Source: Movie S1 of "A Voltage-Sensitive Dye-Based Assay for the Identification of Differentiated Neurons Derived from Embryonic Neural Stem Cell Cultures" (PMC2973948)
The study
The authors test whether fast voltage-sensitive dyes, applied from outside the cells, can be used to look for electrically active neurons in culture. They compare dyes, patch-clamp cells and apply electrical stimuli.

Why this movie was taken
It is part of a further test in primary mouse (C57BL6) hippocampal cultures, which contain neurons and glia. One neuron is shown, loaded externally with JPW3027 (di-1-ANEPPQ), a membrane dye whose fluorescence depends on membrane voltage. In these experiments the light source was a 200 W metal-halide lamp and the stimulus was 1 V for 5 ms, from electrodes 2.5 mm either side of the neuron. Single panel; colour runs from black through red and yellow to white, probably low to high signal (no colour bar; raw or processed signal not stated). Axis numbers are probably camera pixels; no scale bar. Methods give 1000 frames per second. Playback is 20x slower than real time and the same event is looped 6 times, so repeats are not new events. No clock; stimulus time not marked.

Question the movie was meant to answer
Does the dye signal of the neuron change around an electrical stimulus, and if so when and where in the cell?

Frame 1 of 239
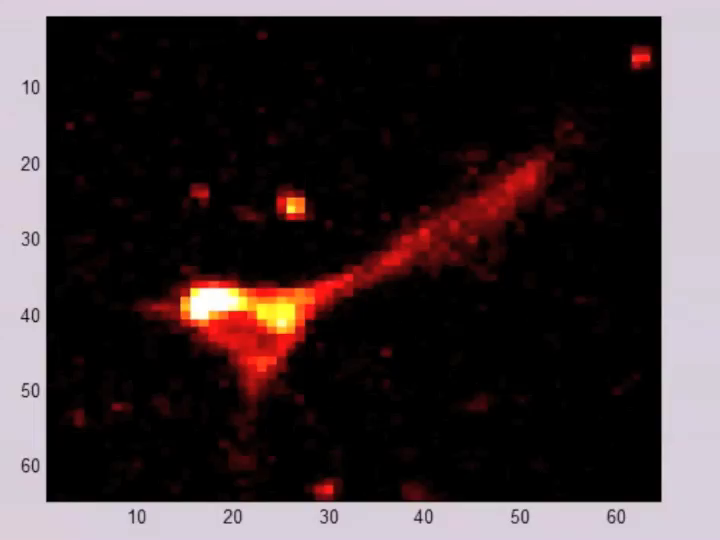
This hippocampal neuron has a roughly triangular cell body with one long, thick process and two shorter tapering ones, a shape that suggests a pyramidal cell with its main dendrite, although no marker confirms this or identifies the axon. At rest, such neurons hold their interior roughly 60-70 mV negative. If depolarization reaches threshold, voltage-gated sodium channels open, usually first near the start of the axon, and potassium channels help restore the negative potential within milliseconds.

JPW3027 sits in the outer leaflet of the membrane and shifts its fluorescence almost instantly with the electric field across it, so imaging at 1000 frames per second can follow a spike, though only coarsely. The experiment asks whether a 5 ms extracellular pulse changes that signal. The pulse could polarize opposite ends of the cell in opposite directions, trigger an action potential, or both.

The neuron is probably still at rest, but a single frame cannot show this. The signal is strongest in two patches of the cell body and weaker along the processes. Such unevenness probably reflects how much dyed membrane lies in each spot, including folded or internalized membrane, so the bright patches should not be read as depolarized. Only a change from this baseline would report voltage.

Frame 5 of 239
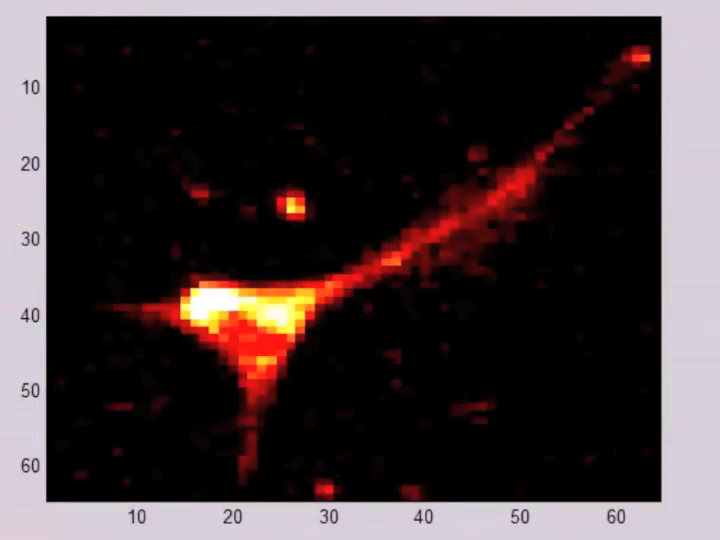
The neuron has probably begun to depolarize: after staying close to baseline, the JPW3027 signal rises almost at once in the cell body and all its processes. The brightest patch of the cell body is already at the top of the scale, so its change cannot be judged, but the dimmer patch beside it rises by about a quarter on the display. The downward process emerges from the background, and so does a thin continuation of the long one, which now reaches the far bright spot. These neurites cannot grow within milliseconds; their dyed membrane has simply become detectable. Within the long process only a narrow core brightens, while its diffuse flanks do not, so the flanks may belong to something other than this neuron.

The bright spots off the cell hardly change, which argues against lamp flicker. A field that only polarized the cell would push opposite ends in opposite directions, whereas here the cell body and all three neurites rise. That fits sodium channels opening and the resulting current spreading through the cell, possibly an action potential. Dyes of this family can also dim on depolarization, depending on the wavelengths used (PMC6646528), so reading a rise as depolarization is an assumption. The unmarked stimulus and unknown display processing leave the spike unproven, and no starting point is resolved.

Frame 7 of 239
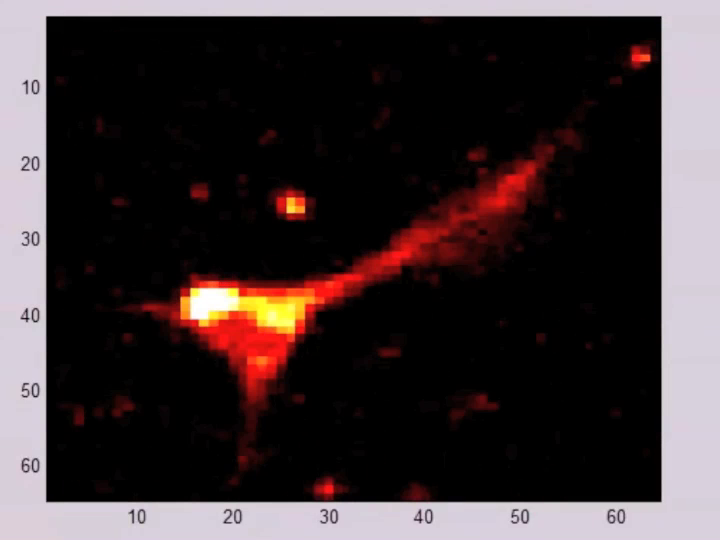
The neuron is probably repolarizing. The JPW3027 signal that rose throughout the cell now falls throughout it: the dimmer patch of the cell body loses its near-maximal core, and the downward process and the thin end of the long one sink back toward background. The brightest patch is still saturated, so its voltage change remains hidden. The off-cell spots again change much less.

A rise and fall this brief fits an action potential, in which sodium channels inactivate and potassium channels let K⁺ leave, pulling the interior negative again. Bleaching is a poor explanation, since it could dim the dye but not produce the preceding rise. However, depolarization below threshold would also decay once its drive ended, and noise could contribute in the faintest neurites. The fall looks nearly simultaneous across the cell, so no direction of spread can be read. The fading neurites are not retracting; their dyed membrane is merely harder to detect.

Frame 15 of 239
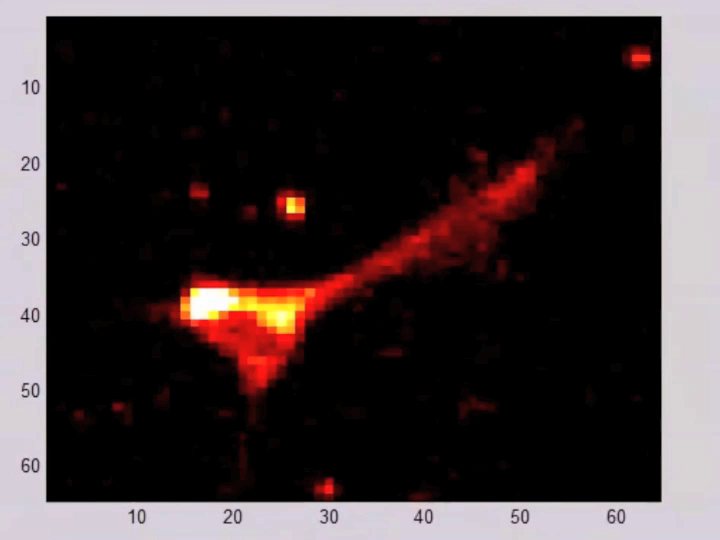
The neuron has probably finished repolarizing and is back near rest. The last of the fall comes early in this interval, when the JPW3027 signal dips slightly further in the dimmer patch of the cell body and in the downward and short side processes. After that the signal levels off, and the remaining changes, including those in the long process, are no larger than frame-to-frame flicker. No second rise appears.

A level signal suggests that the currents across the membrane are balanced again, with open potassium channels holding the interior negative. It gives no sign of the lasting depolarization expected if the pulse had made the membrane leaky, and it argues against bleaching as the main cause of the fall, since bleaching should continue under steady light. Some neurons briefly overshoot below rest after a spike, but a dip that small could be lost in this noise. A brief response followed by quiet still fits one action potential, without excluding a subthreshold response.

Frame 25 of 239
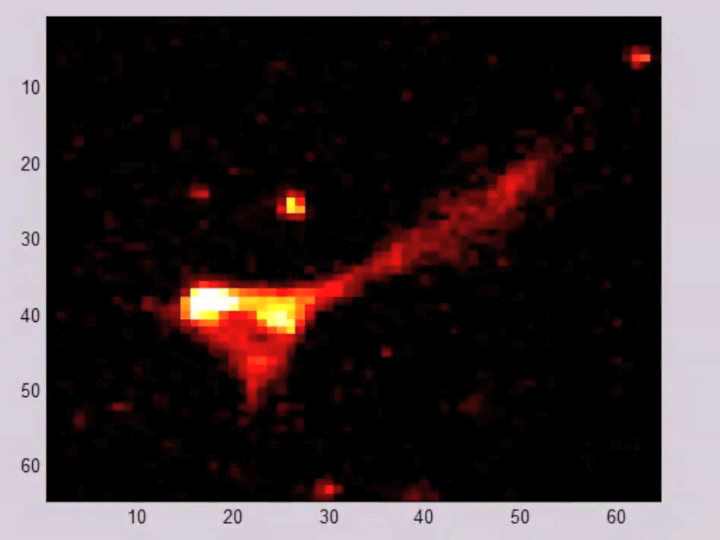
The neuron shows no second response and is probably still near rest. The JPW3027 signal in the dimmer patch of the cell body and along the long process only flickers around its level after the fall. The thin end of the downward process comes and goes and is nearly lost now. Faint speckle also increases in the cell-free background, so noise is a better explanation than local hyperpolarization or a late spike in that branch.

The absence of another rise in the whole cell suggests that the brief response did not start repetitive firing. In neurons generally, sodium channels recover from inactivation within several milliseconds, but a cell held near rest by potassium leak needs new synaptic or injected current to reach threshold again. The quiet does not settle whether the first response was a full action potential, and small synaptic potentials could be hidden in this noise.

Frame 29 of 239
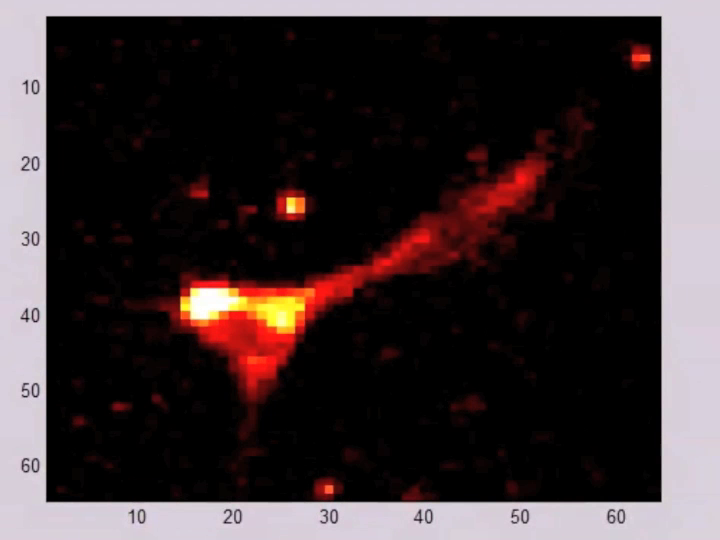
The neuron stays quiet, probably still near rest, with no second depolarization. The JPW3027 signal in the dimmer patch of the cell body holds steady. The long process looks slightly brighter and more continuous at the end of the interval, but only after dimming a little, so this is within its usual flicker. The thin end of the downward process becomes faintly visible again, which supports the earlier reading that its loss was noise rather than local hyperpolarization.

A small synaptic input confined to the long process could in principle raise its signal without the cell body following, because such potentials weaken as they spread along a dendrite. However, dyes of this family typically change by only around ten percent for a 100 mV swing, so an input of a few millivolts would probably be invisible in a single unaveraged recording. The quiet therefore argues against another large, cell-wide response, but not against small synaptic activity.

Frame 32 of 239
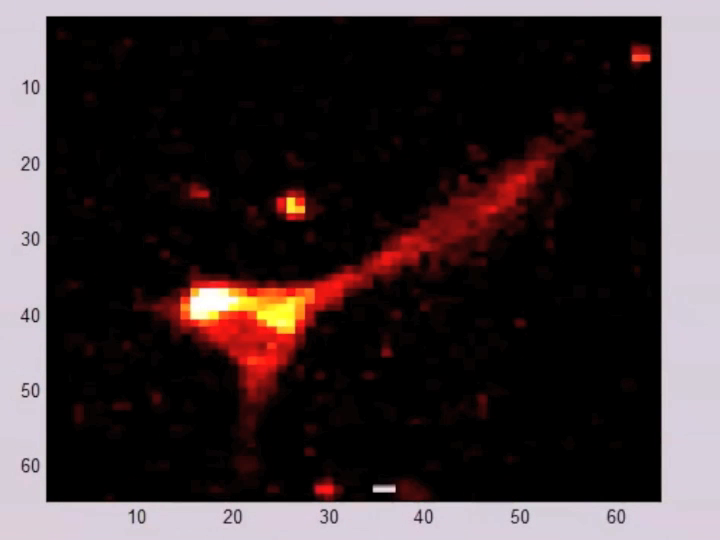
The neuron shows no clear new depolarization, but the electrical pulse may be starting now. A sharp white bar appears below the cell; its crisp edges and sudden onset mark it as an added overlay rather than dyed membrane. It is probably a stimulus marker, although nothing in the frame labels it. The JPW3027 signal in the dimmer patch of the cell body is almost unchanged, and the slightly fuller long and downward processes stay within their earlier flicker.

If the bar does mark the pulse, the earlier notes linked the first rise to stimulation too readily: that rise came before it in this showing, so it could be spontaneous activity or noise. A lack of immediate response would not mean failure. The field must first charge the membrane to threshold, which in neurons can take a few milliseconds, before sodium channels open regeneratively. A rise shared by cell body and processes soon after the bar would support an evoked spike.

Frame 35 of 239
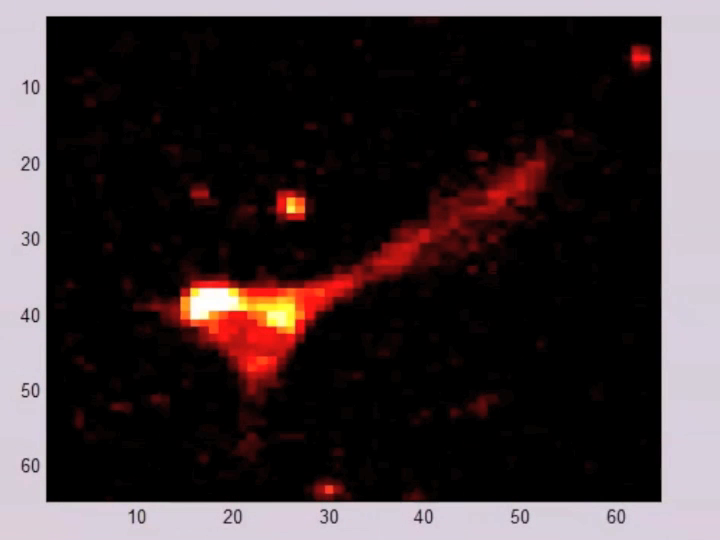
The neuron has not fired a detectable spike by the end of this interval and is probably still near rest. The probable stimulus marker has gone, which suits a pulse of only a few milliseconds. Yet the JPW3027 signal in the dimmer patch of the cell body holds its level, while the long process and the downward process look slightly thinner and fainter. One off-cell spot also dims a little, so noise or slight lamp variation explains this better than hyperpolarization.

No opposite changes appear at the two ends of the cell. Any direct polarization by the field was therefore too small to see, or had already decayed as the membrane discharged after the pulse. A neuron brought close to threshold can still fire after some delay, as slowly growing sodium current overcomes potassium leak. A delayed spike remains possible, but an immediate, large, cell-wide response now looks less likely.

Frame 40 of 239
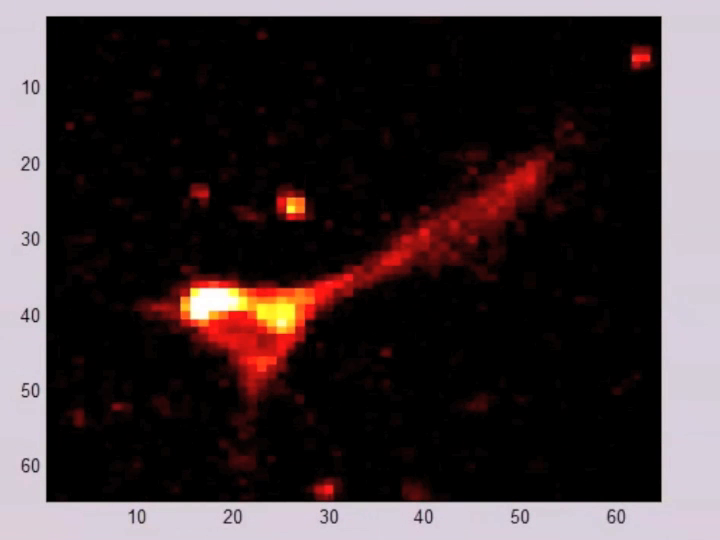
The neuron shows no detectable depolarization and is probably still near rest. The JPW3027 signal in the dimmer patch of the cell body stays within its earlier flicker. The base of the downward process strengthens briefly, then faint speckle appears along its thin end; the long process does not brighten in step, so noise explains this better than a local dendritic potential. There is still no sign of the delayed spike considered earlier, and the evidence for a response to the first bar weakens further.

A second white overlay bar appears for one frame near the end of the interval. It is thinner than the first and sits at the far edge of the field, away from the cell. Reading the first bar as the single pulse is therefore less secure: there may be two pulses, or the bars may mark something else, including a display artifact.

The next frame repeats the opening frame, noise included, so the recording has almost certainly restarted immediately after this bar. The early cell-wide rise should then recur within several frames, as the same event and not a second spike.

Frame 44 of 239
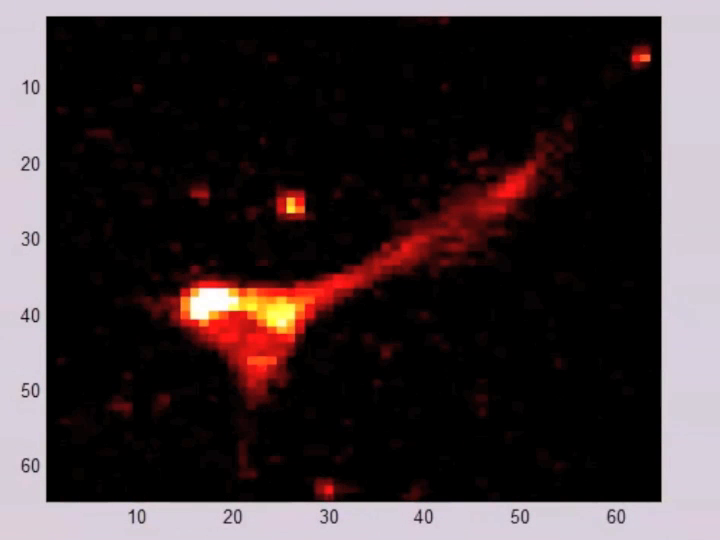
The neuron shows no clear depolarization yet and is probably still near rest. The JPW3027 signal in the dimmer patch of the cell body stays within its flicker. The long process looks slightly more continuous where it leaves the cell body, while the short side process fades a little. Opposite changes on two sides of the cell are what direct polarization by a field could produce, but a small off-cell spot dims too and the changes are no larger than earlier flicker, so noise is the safer reading.

These frames repeat the first four of the movie, down to the background speckle, so the recording has restarted and this is the baseline just before the early rise. A matching rise in cell body and processes in the next few frames would confirm that the rise belongs to the recording, but could not strengthen it as a spike, because a replay repeats the same noise as well as the same voltage.

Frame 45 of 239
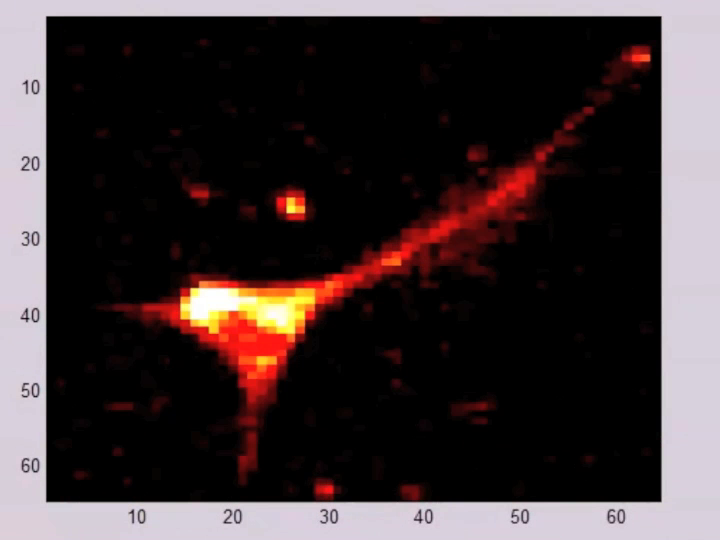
The neuron depolarizes abruptly, almost certainly in the same event as the first rise. Between two neighbouring frames, the JPW3027 signal climbs throughout the cell body: the dimmer patch rises by about a quarter, nearly to the top of the scale, and the paler membrane below it brightens by a similar fraction. The short side process and downward process become continuous. A narrow core of the long process brightens and continues as a thin end to the far spot, while the diffuse flanks of that process do not rise. The isolated spot above the cell barely changes in brightness, which again argues against lamp flicker.

The pattern returns exactly 40 frames later with the same noise, so it is a replay, not a second spike. A jump this fast fits sodium channels opening regeneratively and current spreading into the neurites, but cell body and processes rise together here, so no starting point is resolved. The last bar belongs to the end of the previous pass, so it gives no reliable delay.

The thin end reaches the far spot, but the spot's own core does not brighten, so it is probably separate dyed material beside or under the neurite.

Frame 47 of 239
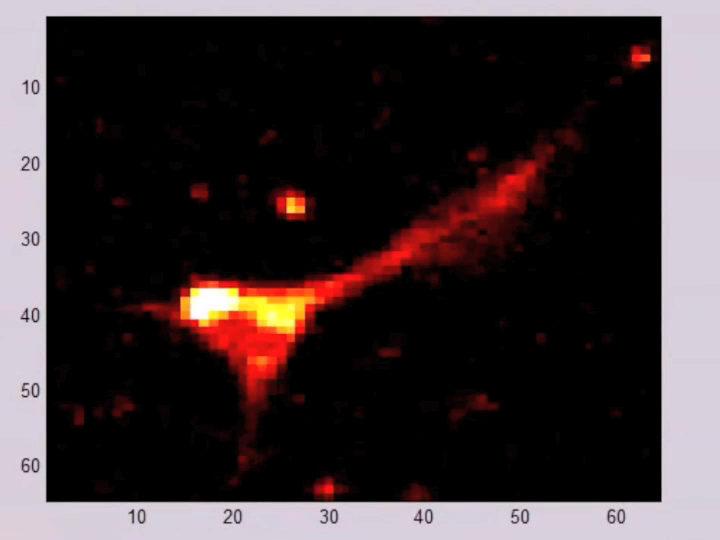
The neuron is probably repolarizing, just as it did after the first rise. Within two frames the JPW3027 signal drops in the dimmer patch of the cell body, which loses its near-maximal core. The short side process and the downward process fade with it, and the thin end of the long process almost disappears. The isolated spot above the cell changes much less, so lamp dimming is an unlikely cause.

Rise and fall both recur about 40 frames after their first showing, so this is almost certainly the same recorded event, adding no independent evidence for a spike.

The thick middle of the long process stays visible and even looks slightly fuller alongside. In other neurons, spikes invading dendrites often last longer than at the cell body, because dendrites have different channels and current reaches them late. Here, though, the lag is no larger than that stretch's usual flicker, so delayed dendritic repolarization is only a guess.

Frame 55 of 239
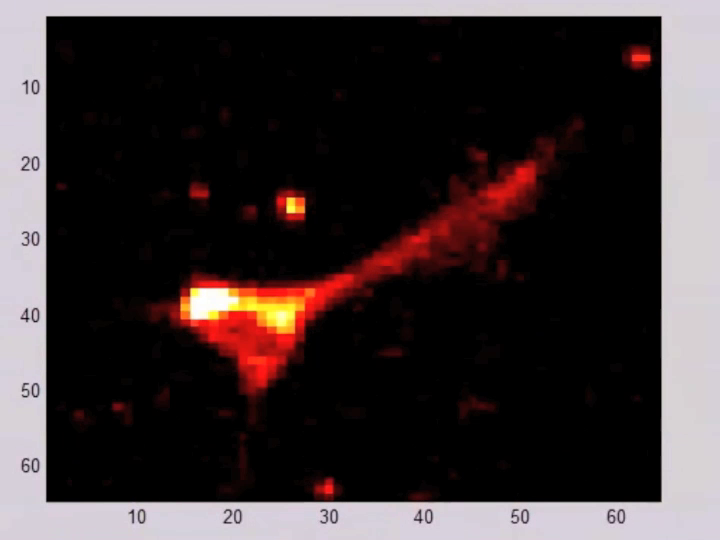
The neuron has probably finished repolarizing and is holding near rest, as it did at this stage of the first showing. The JPW3027 signal in the dimmer patch of the cell body slips slightly further at first, while the downward and short side processes thin into broken traces. After that the cell body only flickers, so most of the fall was over by the previous note and just a small tail remained. A fast fall that then levels off is what potassium efflux would produce as the membrane nears rest and the driving force on K⁺ shrinks, but currents were not measured here.

The fuller edge of the long process turns patchy and waxes and wanes instead of declining steadily, which weakens my guess of delayed dendritic repolarization. No second rise follows, but because this is almost certainly a replay, the quiet adds no new evidence about the neuron's excitability.

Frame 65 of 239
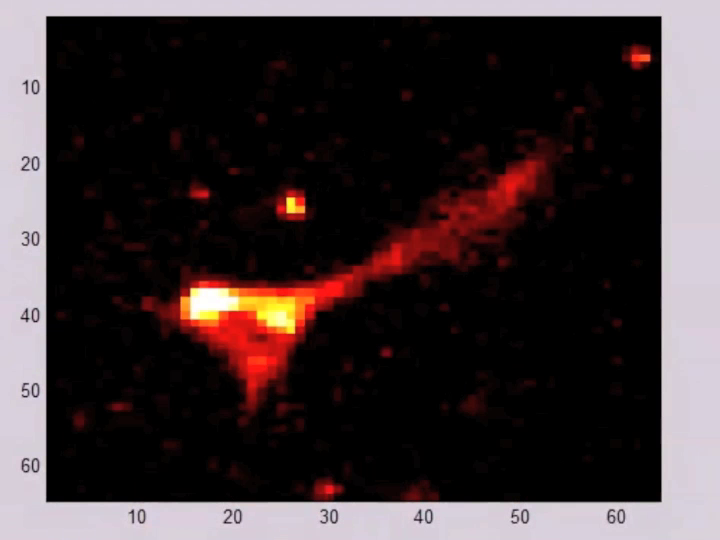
The neuron stays quiet and is probably still near rest, with no second depolarization. The JPW3027 signal in the dimmer patch of the cell body only flickers, and the long process varies from stretch to stretch without brightening or fading as a whole. The downward process is visible along its length at first, then loses its thin end while speckle increases in the cell-free background. The same loss and speckle appeared around frame 25, so even the noise seems to repeat, strengthening the replay reading.

The steady cell body suggests that inward and outward currents stay balanced, with no slow depolarization building toward another spike. In many hippocampal neurons, calcium-activated potassium channels hold the membrane a few millivolts below rest for tens of milliseconds after a spike, making another less likely. Such a small afterhyperpolarization could be hidden here, so its role is only a guess.

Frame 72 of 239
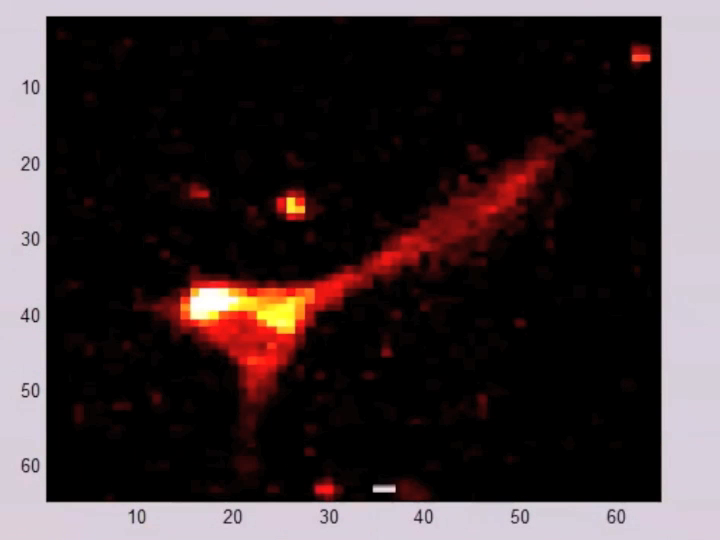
The neuron is probably still near rest as the likely stimulus marker reappears, with no detectable voltage change yet. The bar returns 40 frames after its first showing, as the two rises did. This ties it to a fixed point late in the recording, so it is not a new pulse. The JPW3027 signal in the dimmer patch of the cell body only flickers. The thin end of the downward process is recovered before the bar, but the cell body does not rise with it, so a local potential is no better an explanation than noise.

If the bar marks the pulse, direct polarization could easily be hidden. One volt across 5 mm gives at most about 0.2 mV per micrometre, so a neuron 100 µm long (a guess without a scale bar) would shift by about 10 mV at each end, changing the dye signal by around one percent. A full spike should be far easier to see, and none is visible yet.

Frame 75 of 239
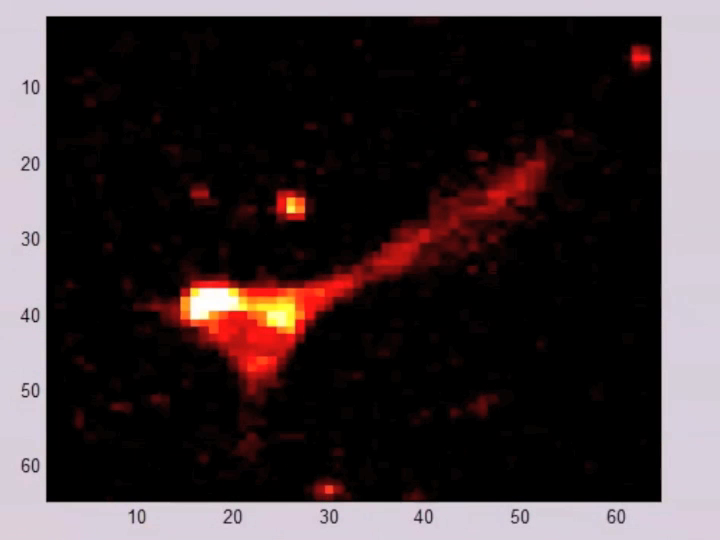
The neuron is probably still near rest and has not visibly responded by the time the likely stimulus marker disappears. The JPW3027 signal in the dimmer patch of the cell body holds its level, while the downward process and the far end of the long process fade toward the background. The isolated spot above the cell does not dim with them, so a lamp change is unlikely; without any change in the cell body, noise in these faint neurites explains the fading better than hyperpolarization. The same fading followed the bar 40 frames earlier, as expected if this is a replay, so the quiet adds no second test of the pulse.

If the pulse did reach the cell, it probably opened too few sodium channels for their inward current to outrun the potassium leak. Any small subthreshold depolarization would then decay as the membrane discharged, and could be hidden in this flicker. A delayed spike is not excluded here, but none was seen after the bar in the first pass.

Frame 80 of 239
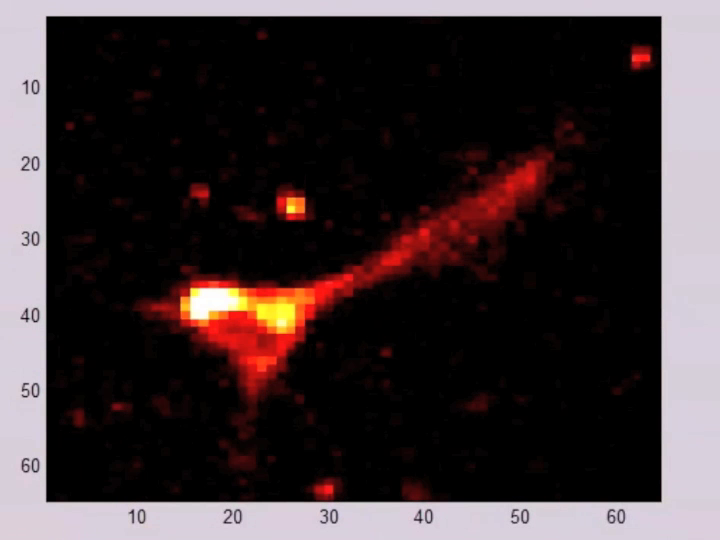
The neuron is probably still near rest, with no detectable response between the two bars. The JPW3027 signal in the dimmer patch of the cell body stays within its flicker. The downward process strengthens briefly at its base, then breaks into speckle near its tip, while the long process shifts only patchily. This matches the pattern just before frame 40, noise included, so it adds no new evidence.

The short bar also returns exactly 40 frames after its last showing, again at the far edge of the field, so both bars sit at fixed points in the recording. If both mark pulses, the second could in principle add to charge the membrane still holds from the first. Only four new images separate the bars, but the real time per image is not known, so how much charge would remain cannot be estimated. No build-up is visible, though it could be too small to see. The frame after the bar again repeats the opening of the movie, so the recording has restarted and a rise in the next few frames cannot be timed from this bar.

